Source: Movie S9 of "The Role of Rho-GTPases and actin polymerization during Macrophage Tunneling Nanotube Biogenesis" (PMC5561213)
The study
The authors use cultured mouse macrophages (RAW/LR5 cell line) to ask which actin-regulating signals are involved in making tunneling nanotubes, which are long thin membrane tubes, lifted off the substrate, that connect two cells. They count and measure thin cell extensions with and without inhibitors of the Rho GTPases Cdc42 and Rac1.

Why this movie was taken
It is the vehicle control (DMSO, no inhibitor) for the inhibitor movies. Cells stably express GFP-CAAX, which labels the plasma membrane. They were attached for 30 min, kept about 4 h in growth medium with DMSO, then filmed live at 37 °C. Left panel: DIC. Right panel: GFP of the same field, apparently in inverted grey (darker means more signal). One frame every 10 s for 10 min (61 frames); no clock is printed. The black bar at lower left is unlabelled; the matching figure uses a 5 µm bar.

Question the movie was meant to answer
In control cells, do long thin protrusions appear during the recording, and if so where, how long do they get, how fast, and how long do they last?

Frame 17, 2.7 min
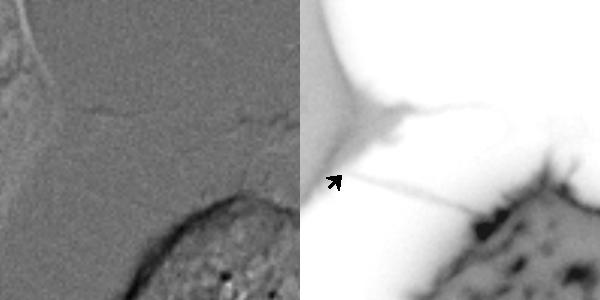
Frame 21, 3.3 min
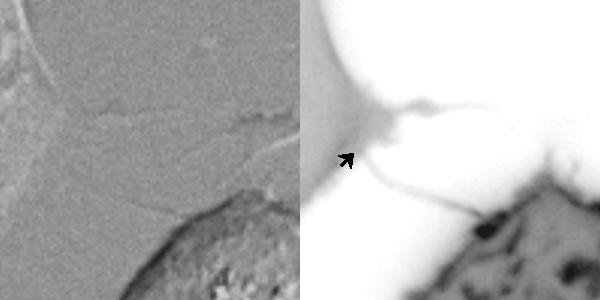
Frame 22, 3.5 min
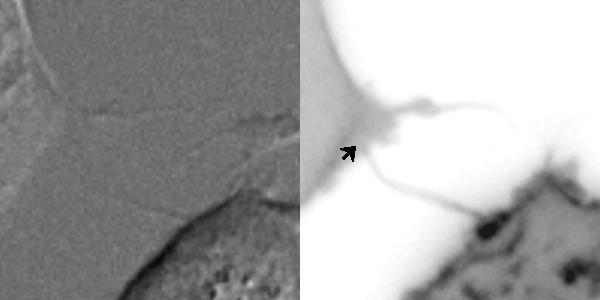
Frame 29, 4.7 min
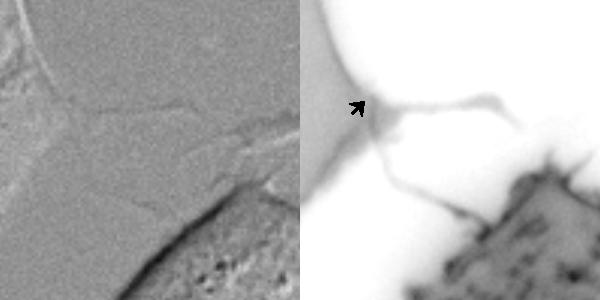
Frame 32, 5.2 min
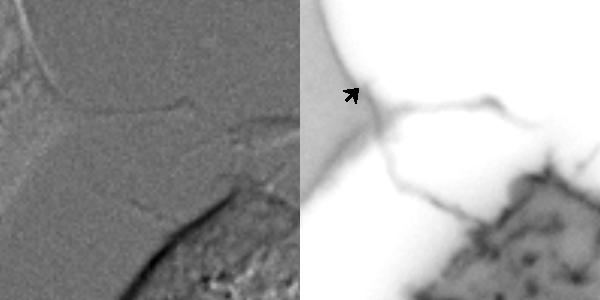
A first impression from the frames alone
The tip travels along the neighbour toward its front, opposite to the expected rearward surface flow. Seen: after apparent contact, the end of the thread moves about 2 µm along the neighbour's flank toward its tapered process (3.0-3.3 min), pauses, and by 4.3-5.2 min can be followed across that front to the far margin. Known: retrograde actin flow in a protruding front usually carries attached material away from the leading edge. Inference: if the neighbour's flow is ordinary, the tip is not passively carried by it. It may be pushed by its own growth, follow an edge, or be drawn by tip adhesion. This would be active crawling over a partner cell rather than simple docking.

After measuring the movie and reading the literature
Macrophage thread lengthens across its neighbour, once
In one event, the end of a thin thread from one macrophage touched a neighbour, jumped to a new spot, seemed to pause, and then a line continuous with it lengthened across the neighbour's corner; the paper's own figure marks this with arrows, and what drove it was not tested.

What cannot be tested comes first. To say that the thread's end moves against its neighbour's surface flow, or crawls, one needs that flow at the same place and time, the depth of the thread, and two colours. This movie has none of them. There is one thread in one recording.

What is seen is this. A thin thread leaves a ruffling macrophage and lengthens by about 17 px per frame until it reaches a neighbour's flank. Between frames 19 and 20 its visible end shifts 29.5 px (2-3 um) in a single 10 s interval while the visible path shortens and bends. The reported 2 um travel is thus one step, a slip or a buckle. For 50 s the visible length stays at 126-128 px, though a hidden end could have moved. From frame 26 a line continuous with the thread lengthens across the neighbour's corner, and the path reaches 181 px by frame 31, at half the earlier rate. The outer shaft stays put and drift is at most 1.7 px.

Some measurements go against this reading. A first detection test found no line before frame 33. The second test, made after that, finds it from frame 26, but its upper limit is not monotonic, and a few rows exceed the null in frames 18 and 24, before the line arrives. The neighbour's far edge darkens from about frame 25 and finally merges with the line. The neighbour's own membrane may therefore make part of it. Continued elongation is still the best account, at 0.6.

On flow, both flank filopodia that were followed moved away from the corner, while the thread's crossing point crept towards it. They do not overlap frames 21-32 and are not at the tip, and filopodial drift is not membrane flow. The wider view suggests, by eye, that the corner is a side stub and not the leading front.

The event does not repeat. Movie S8 is the same recording. In S10 a thread bends near a neighbour and retracts without crossing; S11 and S7 could not test it. Figure 3a already marks this tip from flank to corner to far margin, without discussion in the text read. Dendritic-cell filopodia scanning T cells are the nearest independent case opened. What is left as new is a slip, apparent pause and slower lengthening in one event, so I score it low.

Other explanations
(a) The line is the neighbour's own fold or cortex. For: far edge darkens from about frame 25, contrast rows at y=110-120 in frame 24, merging after frame 33. Against: starts at the thread's entry point and mostly extends with time. About 0.18 for the line up to frame 31; higher after frame 32.
(b) Forward surface movement of the neighbour carries the end. For: the crossing point itself creeps forward about 1 um/min; a swelling appears further out on the process. Against: 2 of 2 flank filopodia go the other way, at other times; the line extends faster than the creep. About 0.08.
(c) Retraction of the neighbour's corner draws or uncovers the thread. For: the corner lamella shrinks over these minutes, by eye, not measured. Against: the outer shaft neither moves nor straightens. About 0.09.
(d) Active tip crawling by adhesion or motor. No evidence separates it from growth. About 0.05.
(e) Stage drift: excluded as the cause; DIC shift at most 1.7 px over frames 15-35.

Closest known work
Nearest opened: PMC5561213 itself, the same event with arrows in Fig 3a. Nearest independent opened: PMC3369929, HIV-infected dendritic-cell filopodia whose tips scan the T-cell membrane after contact at 0.34 um/s for about 14 s. Same: a myeloid protrusion tip moves over a partner's surface. Different: virus-tipped, pivoting, much faster; the lengthening seen here is not described in the passages read.
Also opened: PMC2910478, filopodia moving laterally along the lamellipodium or towards the cell body, a precedent for the flank drift; PMC10585809, macrophage filopodial tip vesicles, no tip travel in the passages read.
Abstract only: PMC2518865, retrograde transport of virus particles along protrusions; PMC3765352, neuronal filopodia crawling over ridges.
Left as new: the jump, apparent pause and half-speed lengthening in one event. The search was limited to open-access titles and abstracts.

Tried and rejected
Fixed-corridor kymograph: negative by threshold before frame 33; I attribute this to the corridor catching the neighbour's edge. The row-wise contrast test was designed after seeing that failure, so it is not independent confirmation. Membrane flow: not measurable. Process swellings as flow marker: rejected, mixed directions (one stays at x=421-428 in frames 19-28, another appears near 494, mass later moves inward). S8 as a repeat: rejected, same recording. Scale: S8's 5 um bar gives about 0.076 um per S9 px, S9's bar as 5 um 0.071, Fig 3a's bar by eye about 0.105, the supplement's 10 um 0.143. The authors' arrow covers pixels near the tip through frame 33.

